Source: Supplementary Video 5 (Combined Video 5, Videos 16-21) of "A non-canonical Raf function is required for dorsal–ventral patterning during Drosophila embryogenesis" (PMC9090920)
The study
The authors examine what the kinase Raf, which acts downstream of receptor tyrosine kinases such as EGFR and Torso, does in patterning the early Drosophila embryo. They use Raf926, a new allele with a 17-nucleotide deletion that causes a frameshift and a premature stop codon. Eggs come from mothers with Raf926 mutant germlines.

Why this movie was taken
To follow living Raf926 embryos at later stages, with attention to the yolk. Two embryos are shown, one per row. Left: brightfield. Middle: confocal GFP (green), driven broadly by Tubulin-QF2>QUAS-GFP; it is a general label, not a reporter of a pathway. Right: composite of the two for the same embryo. There is no wild-type embryo in this file. Each panel has a scale bar, but its value is not stated in the text; frame interval and total duration are not given. Embryo orientation is not stated.

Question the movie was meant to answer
How do the yolk and the overall form of Raf926 embryos behave over time, and is it the same in both embryos?

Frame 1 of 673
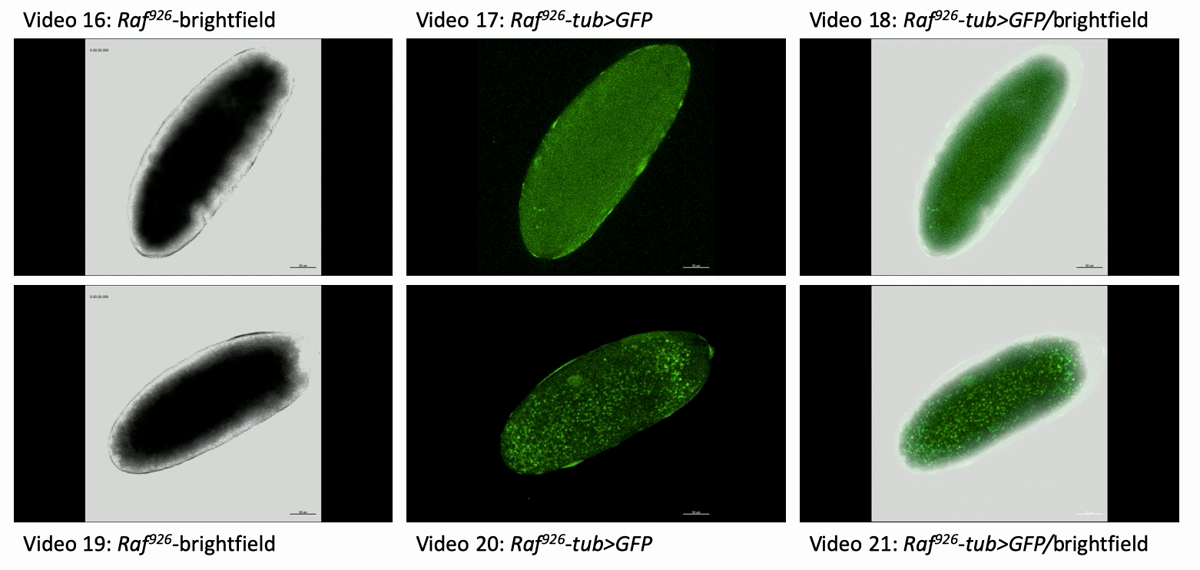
The fly embryo is a sheet of cells around a central store of yolk, all held inside a stiff vitelline membrane. Normally, maternal Raf relays Torso signals at the two poles, which specify the terminal regions, including the gut primordia at both ends. The midgut grown from those primordia later encloses the yolk. Raf also acts downstream of EGFR, which helps pattern and maintain the epidermis. Eggs from Raf926 germlines lack normal maternal Raf, and companion movies of this study show Raf926 embryos without a ventral furrow or patterned twist-GFP, so mesoderm is probably missing too. This movie tests whether such an embryo can still shape itself and contain its yolk.

At clock zero, both embryos still hold a large, undivided yolk mass, which blocks transmitted light, beneath a paler rim of peripheral cytoplasm or cells. Neither shows clear segments or a formed gut. The upper embryo's rim folds inward on one flank near one end, possibly a furrow or a local defect. The lower embryo has an uneven surface drawn back from the membrane at one pole; with orientation unknown, I cannot call this a terminal defect.

The upper embryo's GFP is a diffuse haze that fills the membrane to its edge, with a few spots along that edge, so much of it is probably background from the envelope or its fluid. The lower embryo is strongly punctate. Those puncta may be labelled cells, yolk nuclei or autofluorescent yolk. The embryos may differ in stage, expression or focal plane, and without a wild type I cannot assign these features to Raf loss.

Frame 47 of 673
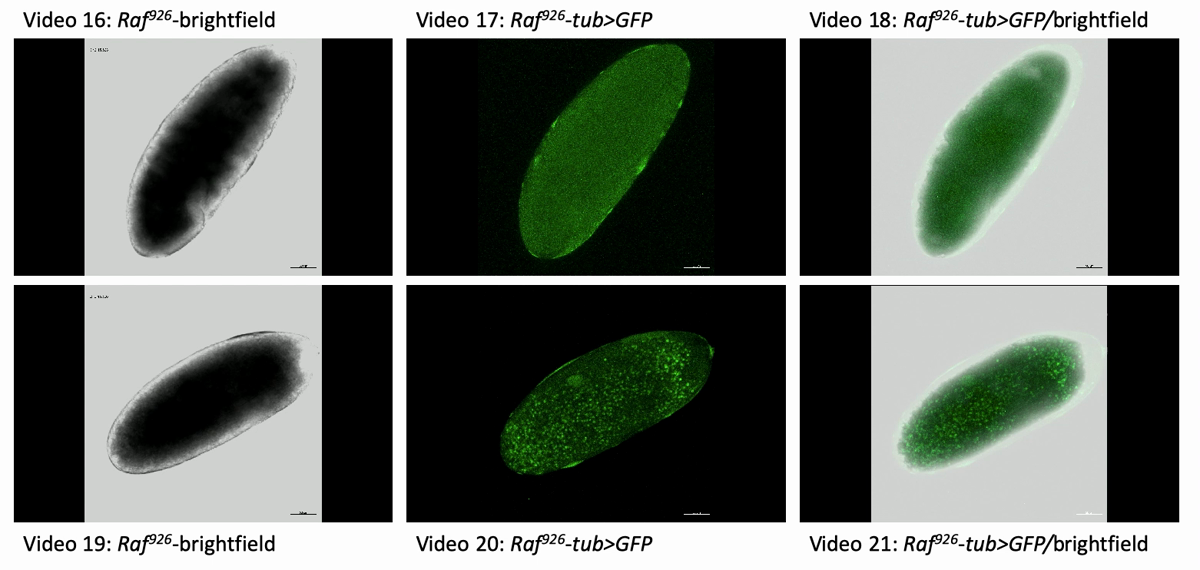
The upper embryo is actively remodelling its yolk, while the lower one is nearly still. In the upper embryo, the flank indentation has deepened into a hooked cleft that cuts into the yolk. New shallow notches scallop the opposite flank, and a pale patch has opened near the far pole, where yolk has thinned or been displaced. Peripheral cells are probably folding or contracting against the fluid yolk and pushing it aside. The deepening makes a fixed local defect less likely, but I can't tell a normal gastrulation-type furrow from disordered folding without a wild type or known orientation.

The lower embryo keeps its undivided yolk and its gap at the retracted pole, and its puncta hold their overall pattern, so little large-scale tissue flow has occurred there. The opening picture is held for most of this stretch, and the panel clocks stay within their first hour, so this covers only one or two new pictures and is a weak test of whether the embryos differ in activity. The GFP-only views barely change and may not be in step with the other panels, so they cannot be used to argue against movement.

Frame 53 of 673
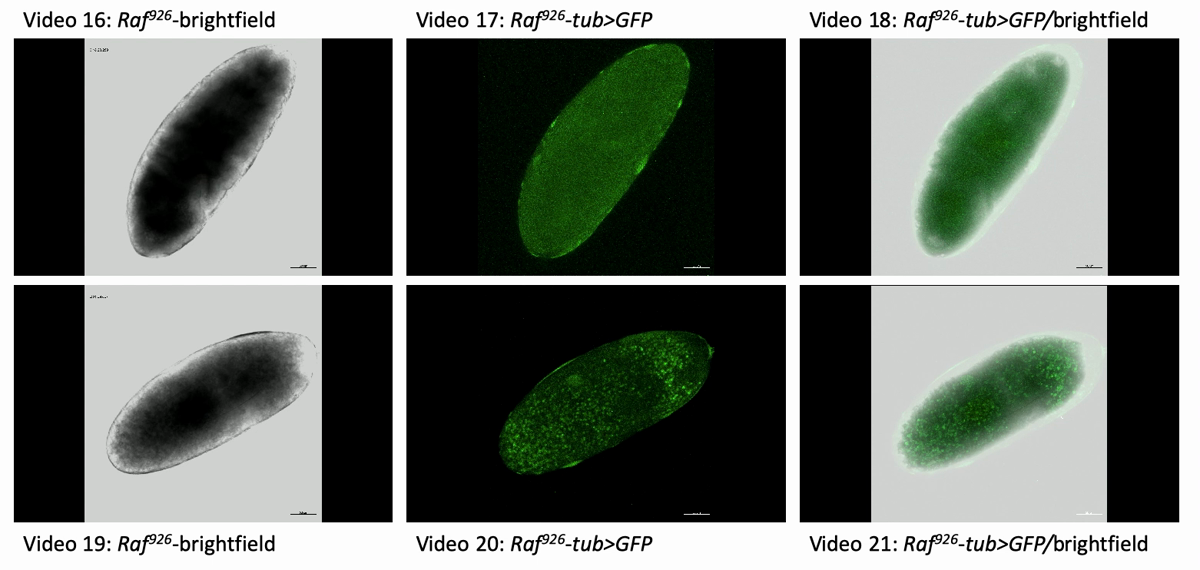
The lower embryo has now begun to rearrange its yolk. Its almost uniformly opaque yolk lets light through over much of its length, leaving a dense core off-centre and a paler notch on one flank. This happens within one new picture, and the opening still was held, so its earlier quiet says little about arrest. The background is equally bright, so a simple lamp change is unlikely. Yolk has probably spread, thinned or shifted out of the light path, though a focus change could contribute. The puncta support real displacement: in the composite they have thinned across a band between the main body and the cluster near the retracted pole. That favours puncta carried with the yolk, but doesn't identify them. The gap at that pole persists.

In the upper embryo, the hooked lip has flattened while pale streaks still cut into the yolk beside it, so the fold is being reshaped rather than simply deepening. Shifting tissue contraction could do this, but neither embryo shows an enclosed midgut or regular segments.

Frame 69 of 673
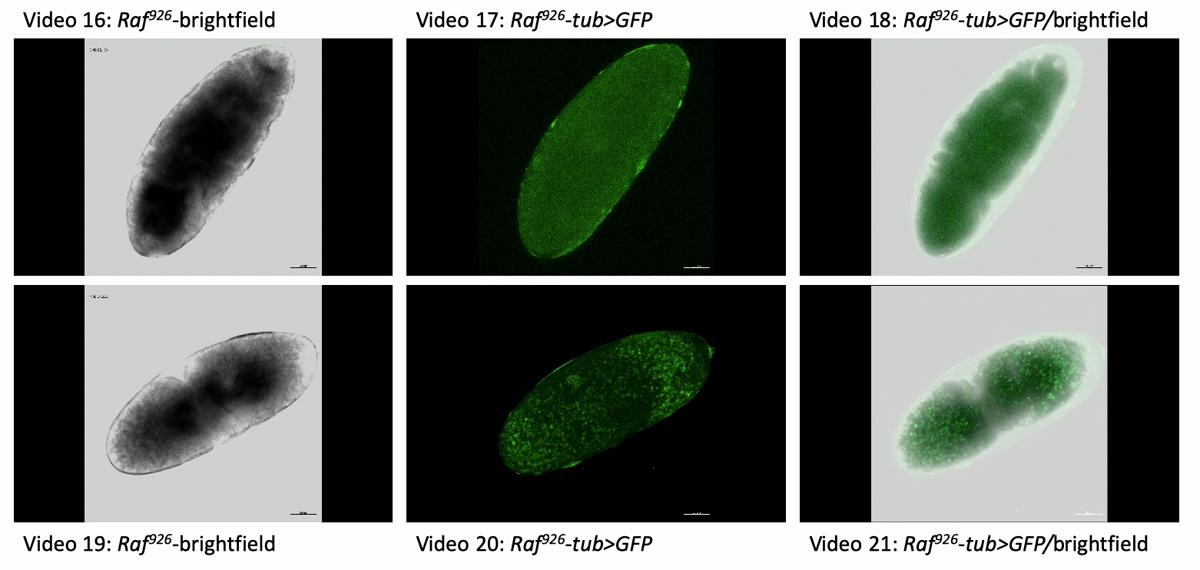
The lower embryo is constricting around its middle, dividing its yolk into two connected lobes. The yolk shifted only slightly at first. Then a sharp cleft cut into one flank, facing a paler region on the other, and the composite now shows two puncta-rich masses joined by a narrow waist. The surface itself folds inward while the vitelline membrane keeps its shape, so this is tissue deformation rather than focus or yolk thinning alone. The gap at the retracted pole has narrowed, so the two ends are being reshaped together.

The upper embryo now also has a notch opposite its older cleft, partly pinching off the yolk near that end, and the pale hooked patch at the far pole has grown.

In other embryos lacking Torso signalling, the germ band buckles when posterior invagination fails (PMC4636290), which may explain these folds. In a companion movie, another Raf926 embryo with no ventral furrow makes a similar transverse fold that opens and relaxes within about ten minutes, so such folds may be characteristic of the mutant. A midgut constriction is less likely, because no enclosed gut is visible and normal gut constrictions need contracting visceral muscle (PMC9275821), which comes from mesoderm.

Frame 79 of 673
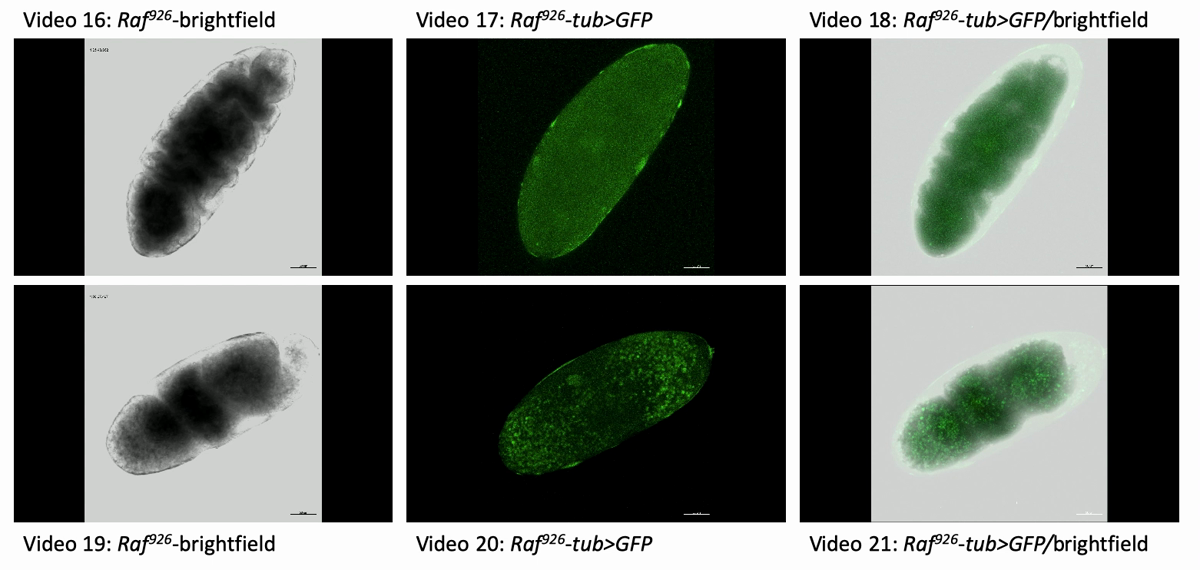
The lower embryo has added a second constriction, so it now holds its yolk in three lobes instead of two. The older cleft persists, while a second, shallower one crosses further toward the retracted pole. The composite shows puncta in all three lobes, including the former waist, so the puncta and yolk are probably being redistributed together. The narrowing of the polar gap was temporary: the lobes have shifted roughly 45 µm (taking the scale bar as 50 µm) toward the opposite end, leaving loose granular material in the gap. This could be shed cells, leaked yolk or pole cells left outside, and its source isn't visible.

The upper embryo has folded along both flanks, with several notches where its outline was smoother and one deep enough to part the tissue from the vitelline membrane. The end lobe is now more sharply set off.

Multiple folds argue against a single local defect. Buckling or body-wall contraction remains likely, but segment grooves could contribute. In normal embryos, midgut constrictions also divide yolk, but inside an intact body wall; here the outer surface itself indents.

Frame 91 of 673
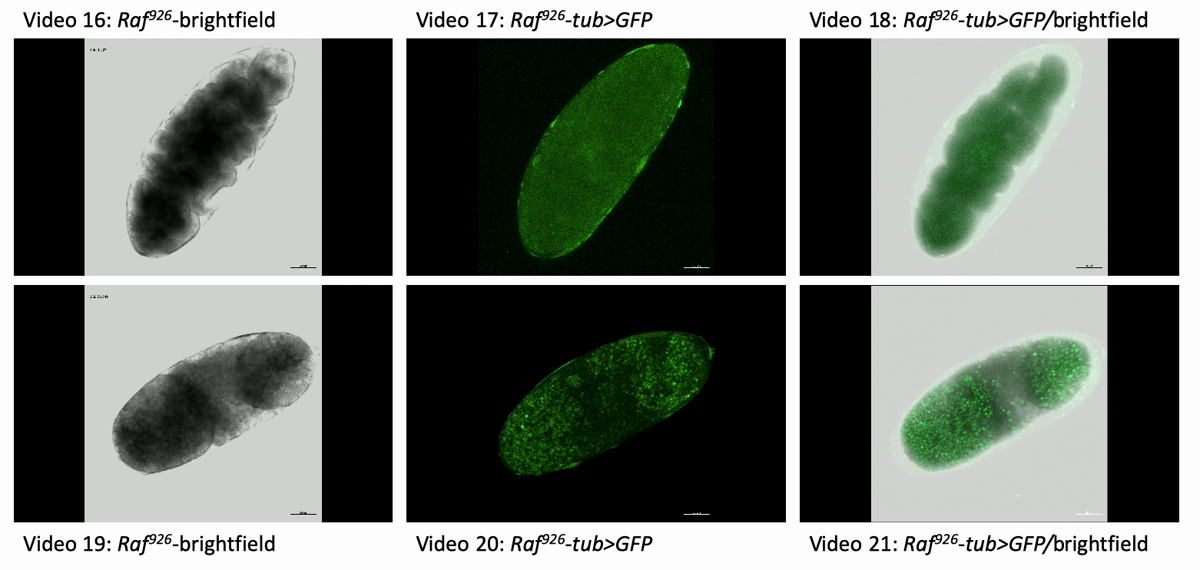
The lower embryo's yolk is being divided reversibly, so its earlier folds were not steps in a steady progression. Its three lobes first merged into one ragged mass drawn back from both poles. The body then filled the membrane again, and its yolk parted into two masses. Most puncta sit in these masses and few in the pale bridge between them, further support for puncta travelling with yolk. This time the outer contour is fairly smooth, with only a small notch on one flank, so yolk can be displaced without a deep body-wall fold. Waves of contraction and relaxation pushing loosely confined yolk would fit. By the panel clock successive pictures are about 13 minutes apart, long enough to hide a whole fold, so I can't follow any one cycle, and rolling of the embryo could exaggerate the change.

The upper embryo changes more slowly and keeps its folds: its flank lobes are rounder and the clefts better defined. That persistence suggests stable tissue folds, perhaps segment-like, whereas the lower embryo's lobes look transient.

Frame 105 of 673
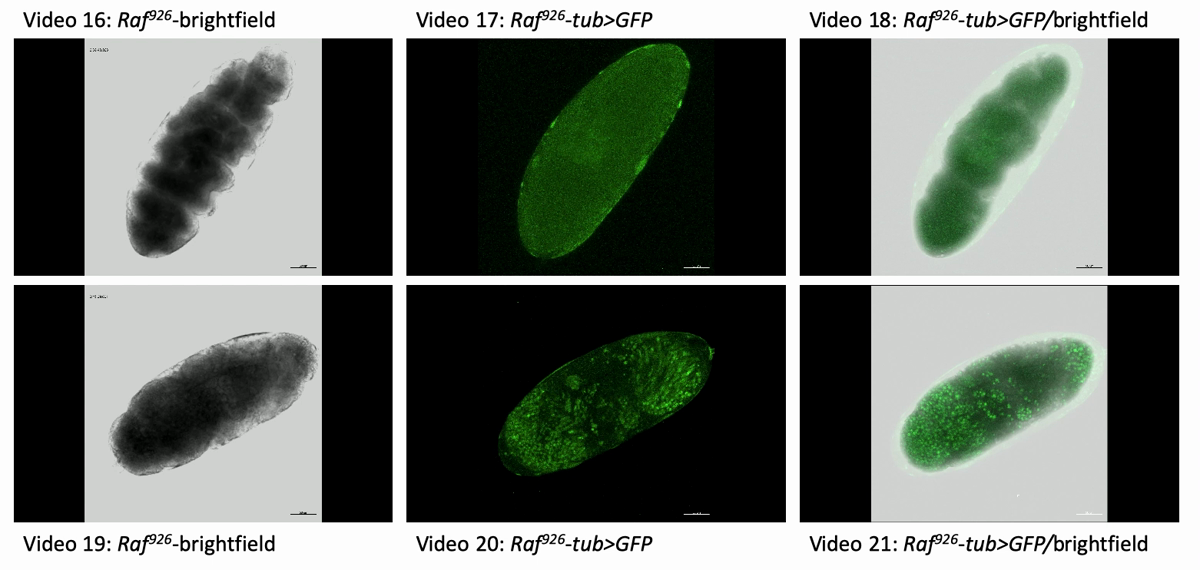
The lower embryo has reversed its yolk division again, which strengthens the case for repeated contraction and relaxation. The pale bridge first darkened gradually as yolk seeped back between the two masses. The masses then merged into one long core, while the body surface became scalloped and a paler zone opened at the previously retracted pole. Puncta reappear across the former bridge in the composite, as expected if moving yolk carries them. In the GFP-only view many are drawn into streaks, probably from rapid flow during image capture. That view runs about three pictures behind the lower embryo's other panels, so the streaks most likely record the earlier ragged collapse of the three lobes, not this merging.

The upper embryo held its folds for most of the interval, then its clefts sharpened, and a pale band now crosses almost the full width behind the end lobe. Deepening folds are probably squeezing yolk into compartments, but whether these are segment grooves or disordered buckles remains unclear. Both embryos appear to jump together only because every panel changes picture at the same moment, so this is not evidence of a shared event.

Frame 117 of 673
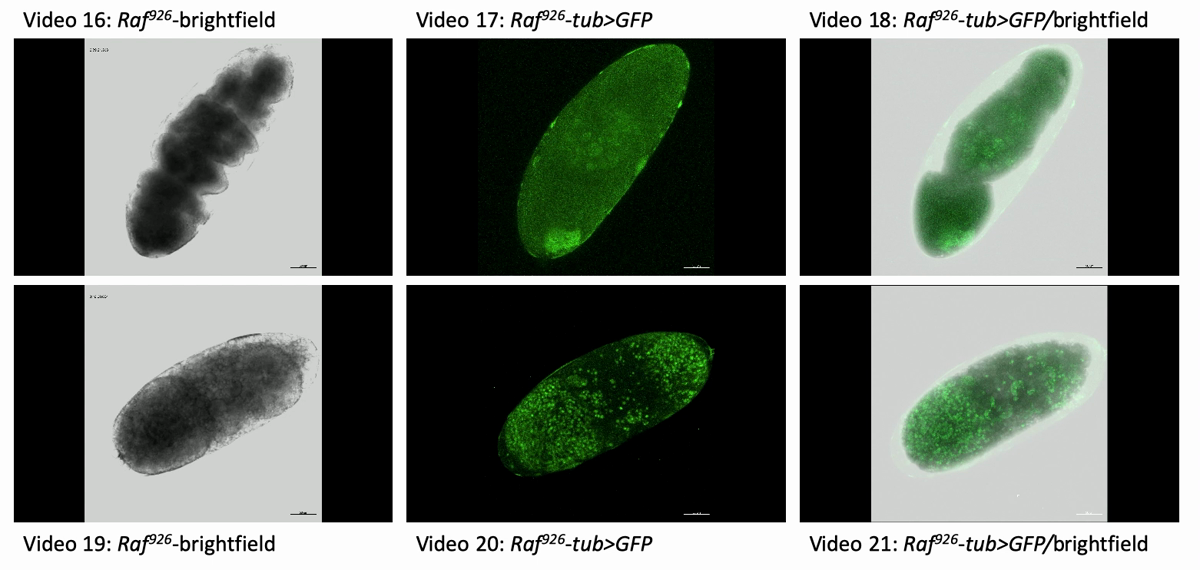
The upper embryo's yolk compartments are communicating, not sealed. In brightfield, yolk darkens the pale band behind the end lobe, merging it with its neighbour, while a deep flank cleft remains further along and the pale patch at the opposite end widens. My earlier view of these folds as stable was therefore too strong. The composite, which runs about three pictures ahead of this brightfield and in step with the GFP, already shows a severe constriction leaving two yolk masses joined by a narrow waist.

In the same new picture, GFP appears as a bright patch at that embryo's end and a weaker cluster mid-body. Expression may have risen in local cells, or labelled material may have moved into focus. The haze around the body also brightens by about a tenth at once, after fading steadily, so a change in focus or recording probably contributes to this jump.

The lower embryo draws back from its pole again and its scallops smooth out. Its dense yolk then becomes paler and granular, probably by dispersing or thinning. Puncta remain abundant along the body in the composite, though sparse toward the retracted pole.

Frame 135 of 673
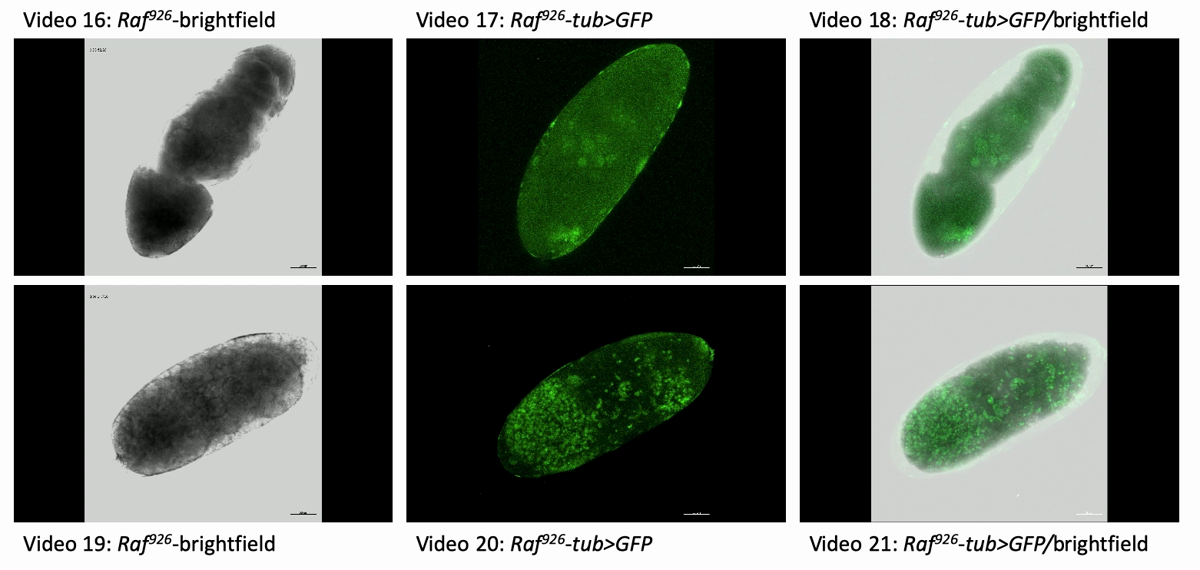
The upper embryo has pinched into two unequal parts: a compact, yolk-dense end mass and a longer, paler body, still joined at a narrow waist. The serial flank lobes held at first, then gave way to this single deep cleft between one picture and the next, about three hours in by the panel clock, while a curved fold formed at the opposite end. Tissue has drawn away from the vitelline membrane beside the waist, so the body wall itself is constricted. Circumferential contraction probably drives yolk into the end mass, though buckling could do the same, and the change is too coarsely sampled, and perhaps interrupted, to give a speed. Losing the lobes weakens my segment-groove reading.

The GFP haze is as bright in the emptied space beside the waist as over the body, so it is background, and only the discrete structures report labelled material. Several large round bodies now resolve mid-body, and the end patch has become smaller and more broken up. The bodies could be yolk nuclei with their cytoplasm or rounded cells.

The lower embryo keeps its granular yolk and polar gap without a new constriction. Its puncta thin near that pole, then regroup, so internal material still moves while the outline stays nearly constant.

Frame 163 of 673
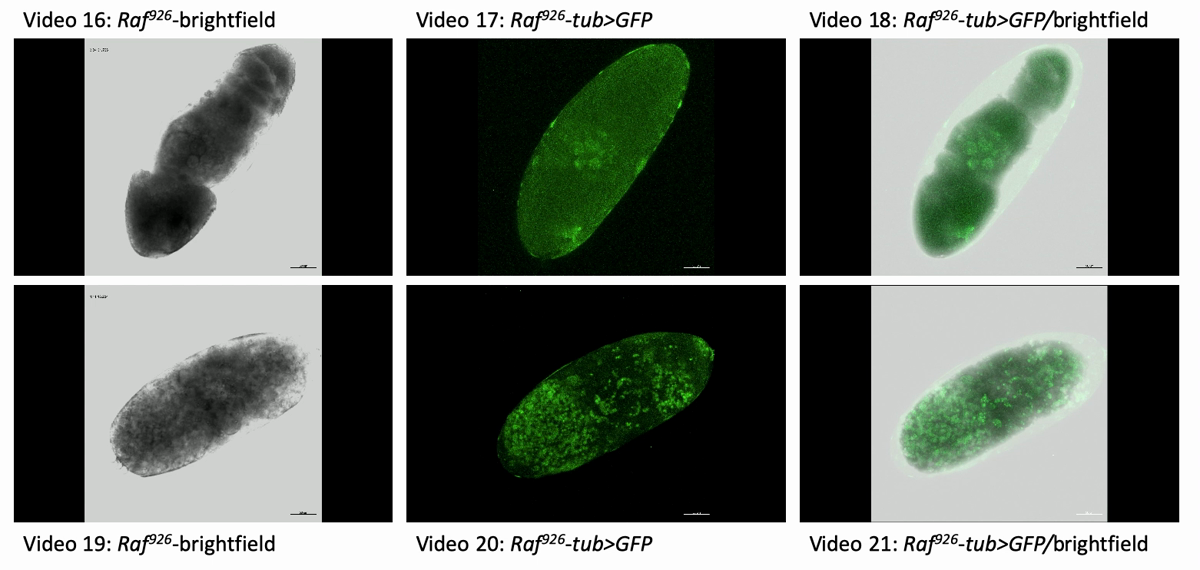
The upper embryo's deep waist is already easing, so it behaves like a slow constriction and not a permanent division. In brightfield the waist widens modestly, from about 95 to over 105 µm (taking the scale bar as 50 µm), and the composite, which runs ahead, shows it opening further. The dense end mass changes little, while pale curved creases sharpen across the opposite end. Late in the interval, the composite abruptly shows a second constriction there, setting off a paler lobe and leaving three yolk compartments. Brightfield is probably showing an earlier stage of this pinch. Serial contraction or buckling could produce it. It again indents the outer body, unlike a normal midgut constriction. The round GFP-labelled bodies gather more closely in the middle compartment, and similar rounded outlines appear in brightfield near the waist, so they are probably real structures, not just patches of expression.

The lower embryo loosens its yolk instead of dividing it. Its polar gap narrows and reopens, then the yolk becomes coarser and paler at both ends around a denser middle. Puncta remain in the pale region, weakening my view that they always travel with dense yolk.

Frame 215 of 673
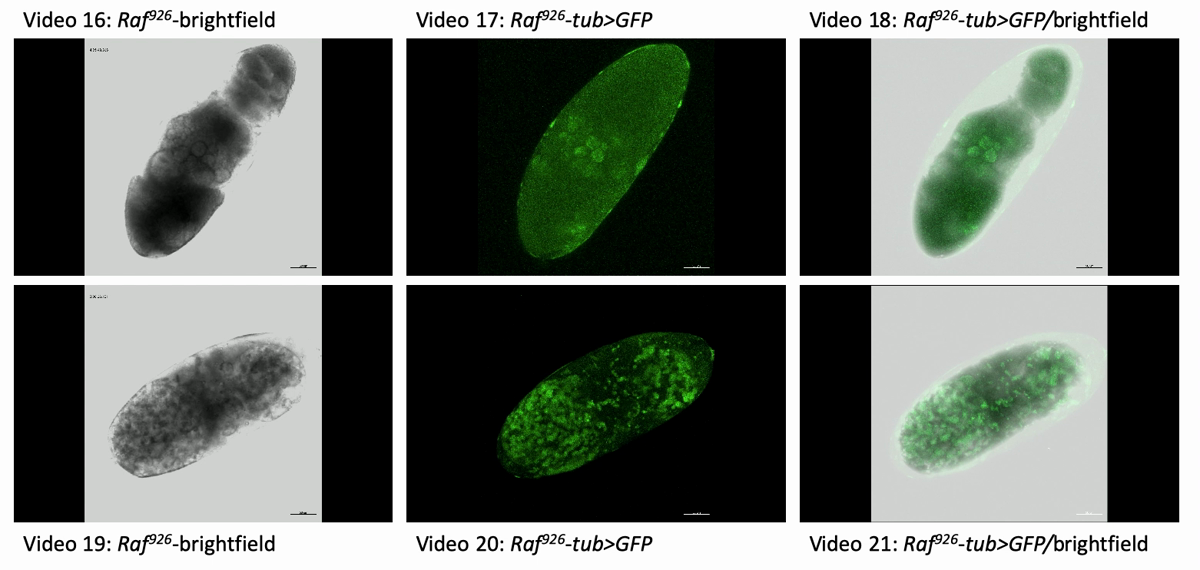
The upper embryo is now narrowing at a second site. A neck tightens steadily between its middle compartment and the paler end lobe, from about 105 to 85 µm across, as the composite showed earlier, while dense yolk gathers on the middle side of it. The older waist opens further: one flank keeps a sharp cleft, but the end mass lengthens and broadens against its neighbour. Constriction may be shifting along the body wall, with fluid yolk redistributing the pressure.

In the middle compartment, large round bodies become sharply outlined in brightfield and are fewer and bigger in GFP. At roughly 20-45 µm they are large for single epithelial cells, and their packing suggests membrane-bound yolk masses, swollen cells or cell clusters rather than bare yolk nuclei. Merging is possible, but I can't see a fusion, and focus may contribute.

The lower embryo forms no new deep constriction. Its yolk breaks into coarser clumps with clear spaces, and its puncta become larger patches, sparser mid-body. Both interiors are therefore coarsening, possibly as yolk coalesces or degenerates, though only the upper body is strongly pinched.

